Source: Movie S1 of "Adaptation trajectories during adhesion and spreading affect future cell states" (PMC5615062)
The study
The authors seed human mesenchymal stem cells (hMSCs) on substrates with different physical properties, namely polyacrylamide (PAAm) gels coated with collagen or fibrin, and soft gels made of collagen or fibrin. They follow cell shape, gene expression and later cell behaviour on each.

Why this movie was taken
It is one of four live-imaging movies, one per substrate, documenting cells after seeding. This one shows an hMSC on a collagen-coated PAAm gel. The gel stiffness is not stated for this movie; it is probably the stiff gel (about 23 kPa), but a medium gel (about 3 kPa) was also used. Cells were seeded sparsely so that single cells could be watched. Label-free phase contrast in a single panel, with no fluorescent marker; grey levels show optical contrast only. Images were taken every 2 min; the printed clock fits hours:minutes, running from 00:00 to 03:58. No scale bar is visible in the first and last frames.

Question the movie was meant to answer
How do the shape, size and outline of a cell behave over the first hours on this substrate?

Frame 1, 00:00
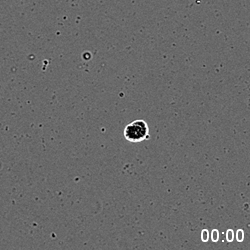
A single human mesenchymal stem cell has just been seeded on polyacrylamide, a gel it cannot grip by itself; the thin collagen coat supplies the ligand. In adherent cells generally, collagen-binding integrins (mainly α1β1 and α2β1) engage that coat and cluster into adhesions linked to actin. Arp2/3-driven actin polymerisation then pushes the membrane outward, while myosin II pulls on the adhesions. If the gel resists the pull, adhesions mature and the cell flattens; if it yields, spreading is usually limited. The experiment therefore asks how far, how fast and how evenly this cell spreads over four hours on an elastic, non-fibrous surface.

At 00:00 the cell is still essentially unspread. It is compact and nearly round, with the strong phase halo of a thick, steep-sided body, so cortical tension probably still dominates its shape, as in cells recently detached from culture. No lamella or filopodia are visible around it. One side bulges as a broad, smooth lobe, possibly a bleb or an early bias in shape, and a small knob on another side could be a bleb or attached debris. Whether integrins have already engaged the collagen cannot be told from phase contrast. With no neighbour in view, cell contacts should not guide its shape.

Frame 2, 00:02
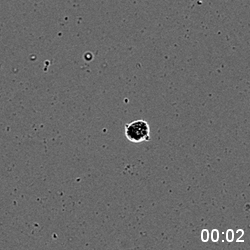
The cell is reshaping its cortex without yet spreading. The broad lobe present at 00:00 has merged into the body within two minutes: the crease that set it apart is nearly gone and the outline is rounder. That speed favours a bleb over a lasting bias in shape. In other cells, pressure pushes membrane away from the cortex, then actin and myosin II reassemble beneath it and pull it back, typically within a minute or two. Here the lobe could instead have been refilled by cytoplasm, or the loosely held cell may have rolled slightly.

A small new knob has appeared at the margin roughly opposite the older one, which persists and looks slightly more prominent. They may be small blebs or first short protrusions; the older one could still be debris. The cell's footprint is about the same and the thick-body halo remains, with no lamella, so contractile tension probably still prevails over adhesion-driven spreading. Its slight displacement matches the drifting background, so it is not migration.

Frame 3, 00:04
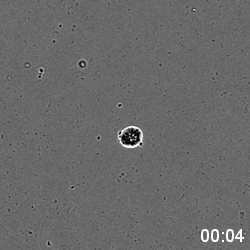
The cell keeps rounding up and still has not begun to spread. The flattened shoulder beside the newer knob has filled out, so the main body is now almost circular, as expected if an actomyosin cortex under tension evens out the surface after the earlier lobe merged. Its footprint is about the same, the thick-body halo persists and no lamella shows, so any integrin contacts with the collagen are not yet supporting visible flattening.

The margin is active mainly on one side: the newer knob has become a small cluster of two bumps pressed against the body. Successive small blebs or the first short protrusions would both fit, and phase contrast cannot separate them. The older knob opposite has stayed in place with a short tip for a third frame, which makes a single quickly retracting bleb less likely; a lasting protrusion or attached debris fits better. The cell's displacement again largely follows the background drift; any small remainder could be rocking of a loosely attached cell.

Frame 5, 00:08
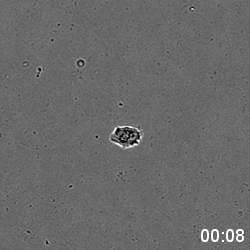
The cell has begun to spread: protrusion is now outpacing the cortical tension that kept it round. By 00:06 it was oval, with fine projections on the side where the paired bumps sat. By 00:08 that side has advanced into a thin, ribbed, blunt-tipped extension, making the cell about a third longer while its width has barely changed. This favours reading those bumps as early protrusions rather than blebs, though a switch from blebs to actin-driven extension remains possible.

The fading halo and paler interior indicate a flattening body. Corners joined by fairly straight edges suggest that the cell now grips the collagen at discrete points, with actomyosin pulling the margin taut between them. Probably integrin adhesions there give polymerising actin something to push from, but neither is labelled. The opposite side advances less and bears short spikes; the older knob no longer projects, its place now a dark patch within the margin, so debris remains possible.

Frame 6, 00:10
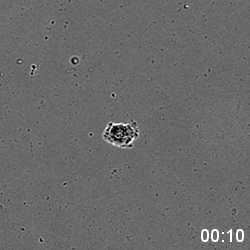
The cell is now spreading from several sides, and the side that lagged at 00:08 is catching up. A thin, uneven skirt has appeared on both flanks outside the thick body, whose bright edge now lies inside the outer margin. The footprint has grown by roughly a quarter in two minutes, along both axes and only slightly more in proportion across the short one, so the cell is a little less elongated. This fits actin-driven lamellae advancing from several places rather than a settled front, with no sign yet of stable polarity.

The skirt is broken into dark, beaded patches, most prominent at the newly advanced corner on the formerly lagging side. These could be ruffles, small blebs or membrane folds; phase contrast cannot identify them as adhesions. Between the two upper corners the margin bows slightly inward, strengthening the idea of contractile tension between anchored points. The collagen coat therefore probably supports grip on both flanks. The cell's overall displacement still follows the background drift.

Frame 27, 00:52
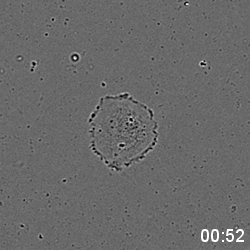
The cell has gone from a thick body to a thin disc, spreading outward on nearly all sides while staying in place. Its footprint has grown about fivefold since 00:10, and its centre has barely moved once drift is allowed for. The bright halo is gone, and the granules and vesicles now lie in a central zone surrounded by a clear lamella. This fits actin polymerisation driving an adherent margin outward on collagen, without a committed front; the early elongation was transient. Area grew only about a tenth in the last ten minutes, slower than the average before, perhaps as membrane tension and contractility begin to balance protrusion.

Advance was not perfectly even: a cleft cut into the margin at 00:42 had filled by about 00:48, probably as neighbouring lamellae advanced and merged. The beaded rim keeps changing, favouring ruffles or small folds over fixed adhesions. Such flattening suggests the gel resists pulling, but does not establish its stiffness.

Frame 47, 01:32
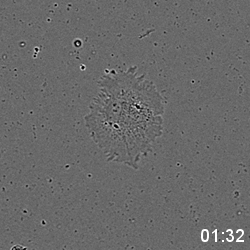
The cell is still spreading, but it is changing how it holds its edge. Its footprint has grown by roughly half since 00:52, with little change over the last ten minutes. The margin has reached a particle that lay outside it, while the cell's centre has kept pace with the background drift, so this is spreading rather than migration. Advance is somewhat greater at two opposite ends, giving a mild elongation without a clear front.

The continuous beaded rim has given way to a thin, serrated margin. Background particles remain crisp, so the edge has probably thinned as folds flattened out. The short spikes, which shift within minutes, could be microspikes, small ruffles or retraction fibres where the edge slips back between anchored points. Fine radial lines, some running toward the margin, may be actin bundles forming under tension against the gel, or membrane folds. An oval area with two dark spots, probably the nucleus with nucleoli, now lies beside the granular organelle zone.

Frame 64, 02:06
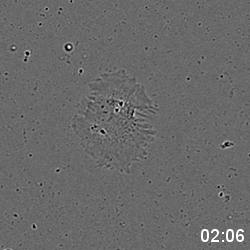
The cell has almost reached its spreading plateau and is now pulling part of its margin back. Its footprint has grown by perhaps a tenth or less in 34 minutes, and its centre still follows the background drift, so it has gained little area and has not migrated.

On one flank, the convex lamellar edge still present at 01:50 withdrew between about 01:54 and 02:02, by roughly a quarter of the cell's width. It left nearly parallel ridges that still end near the old margin, beside a triangular sheet with a sharp corner. Retraction fibres or contractile actin bundles held between adhered tips fit best, probably with myosin II pulling; none is labelled. The opposite flank carried similar ridges from about 01:42 to 01:58, but they faded without a comparable retraction, so this asymmetry is not yet a front.

A refractile sphere touched the first flank at about 01:42-01:44, crossed the lamella and halted beside a perinuclear vesicle by 01:50; the two have since moved together. Its speed did not change at the cell edge, so the medium may have carried it over the surface before the cell captured it. Whether it was engulfed cannot be seen.

The particle the margin had reached by 01:32 came loose after about 01:56, so it no longer marks the edge.

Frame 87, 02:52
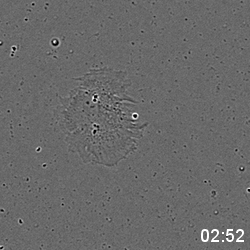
The cell has stopped gaining area and is now redistributing its margin, retracting in one place and filling out in another. Once drift is allowed for, its footprint is about the same as at 02:06 and it has not migrated, which supports the plateau reading.

On the ridged flank, the spike at the corner of the triangular sheet first lengthened, until about 02:28, then shortened while the sheet itself withdrew, mostly between 02:36 and 02:46. A concave edge now lies between that tapered spike and a second cluster of ridges. This favours retraction between tips that still hold, probably driven by myosin II pulling on collagen adhesions, neither of which is labelled. A second refractile sphere drifted into the hollow by 02:40 and has stayed almost still since, so it is probably debris caught at the edge.

At one end, the jagged margin had smoothed by about 02:22 but kept a pointed corner. That corner rounded into a continuous arc only after about 02:46, probably as actin-driven lamella filled in beside it. Inside, two vesicle clusters, one holding the sphere captured earlier, have shifted in opposite directions while the likely nucleus has barely moved, so cytoplasmic transport or flow fits better than rotation of the whole cell. No stable front has formed.

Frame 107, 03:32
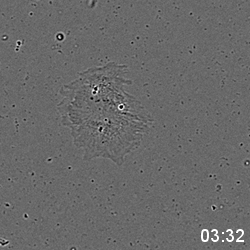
The cell is still trading margin rather than gaining much area: it refills one gap while the edge pulls in beside it. Relative to the substrate, a thin, fibrous lamella has partly filled the hollow on the ridged flank, but the tapered spike on one side of that hollow has withdrawn, mostly between 03:12 and 03:22. The edge now runs nearly straight and obliquely to the tip of the second ridge cluster, which has almost kept its place. That tip, rather than the spike, is therefore the better candidate for a persistent anchor from which actin-driven protrusion can re-extend. At the end that was smooth at 02:52, the arc became a pointed corner by about 03:04 and has kept it, between inward-bowed edges, as expected if contractility draws the margin between adhered points.

The refractile sphere from the hollow, nearly still until about 02:52, has since crept inward by about a fifth of the cell's width and now lies over the cell. Its steady pace is roughly eight times slower than the first sphere's crossing, so it appears coupled to the cell, perhaps riding retrograde actin flow as beads on fibroblast lamellipodia do (PMC5299216), or engulfed. The lower vesicle cluster has separated further, indicating local cytoplasmic movement. The outline is more polygonal, with no lasting front or migration.

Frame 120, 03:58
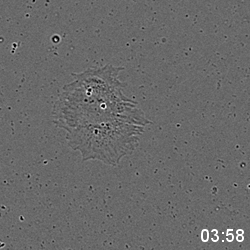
The cell ends the movie at its spreading plateau, still exchanging margin locally. Its footprint is about the same as at 03:32 and it has not migrated relative to the substrate, so protrusion and contraction are probably close to balance. The two corners at the lower end have held their places, with bowed edges around them. On the ridged flank the main tip has advanced slightly and sharpened, and shorter spikes stand out beside it. The opposite flank has pushed out a small corner. Persistent tips with concave edges between them fit adhered points under actomyosin tension, though neither is labelled.

The refractile sphere has kept moving inward at a nearly steady pace, by about a seventh of the cell's width, while nearby vesicles shifted little. That argues against bulk cytoplasmic flow and fits surface carriage by actin or internal transport after uptake. A curved dark band near the upper margin, present since at least 03:48, could be an actin arc or a membrane fold. No lasting front has formed in four hours.

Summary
A suspended hMSC is held round by its tense actomyosin cortex. It flattens once adhesions, probably through integrins on the collagen coat, let actin polymerisation push the margin outward; myosin II then tensions it against the gel. None of these molecules is labelled here. The sequence resembles isotropic fibroblast spreading, where blebbing gives way to low-traction protrusion and then to contraction with high traction (PMC2581916).

The cell stayed compact until about 00:04 while transient bulges, probably blebs, came and went. By 00:08 it was extending from one side, and by 00:10 from several. By 00:52 it was a flat disc with a granular centre and a beaded rim, its footprint about fivefold larger than at 00:10. Spreading then slowed: about half as much again by 01:32, and near plateau by 02:06. The beaded rim gave way to spikes and ridges. Between 01:54 and 02:02 one flank withdrew its edge by about a quarter of the cell's width, leaving ridges behind, and pointed corners with concave edges followed, suggesting that contraction draws the margin between adhered tips. From 02:52 to 03:58 the cell exchanged margin locally, retracting and refilling with little net gain. Its centre followed the background drift throughout, so it spread without migrating.

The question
The movie answers clearly for this one cell and only partly for the substrate. Shape went from round (00:00) through a brief oval (00:08) to a nearly isotropic disc (00:52), then an irregular polygon without a lasting front (03:58). Size increased roughly twelve- to fifteen-fold in projected area, mostly in the first hour, then levelled off by about 02:06. The outline went from smooth to beaded, then spiky and angular, and was still being remodelled at the end (02:52, 03:58). The faint late edge and missing scale bar limit absolute measurement. The stiffness is unstated and this movie has no comparison cell. In the companion movies, a cell on fibrin-coated PAAm flattened but was elongated by 01:58, while cells on a collagen gel were still round at 03:58. Collagen alone therefore does not account for the flattening, but so few cells cannot separate stiffness, ligand and fibres.

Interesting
1. Two refractile spheres were captured at the same flank. The first crossed the lamella between 01:42 and 01:50, stopped beside a perinuclear vesicle and then moved with it. The second halted at the edge by 02:40, then crept inward from about 02:52, travelling over a third of the cell's width by 03:58. I am confident both became coupled to the cell, but unsure whether they ride on its surface or were engulfed; medium flow may have carried the first until it was captured. Adding coated beads with a membrane dye and F-actin imaging would distinguish these; arp2/3, myosin or dynein inhibitors would test the motor.

2. One tip on the ridged flank nearly kept its place while a neighbouring spike withdrew and the hollow between them partly refilled (02:52 to 03:58). It could be a mature adhesion that templates later protrusion and early polarity. I am moderately sure it persists, less sure why. Paxillin and F-actin imaging with traction force microscopy, with and without blebbistatin, would test this.

3. Two vesicle clusters, one including the first captured sphere, moved apart by about a tenth of the cell's width between 02:52 and 03:58 while the cell stayed put. This could reflect microtubule transport or local flow. The separation is clear; the cause is a guess. Lysosome and microtubule labels plus nocodazole would help.

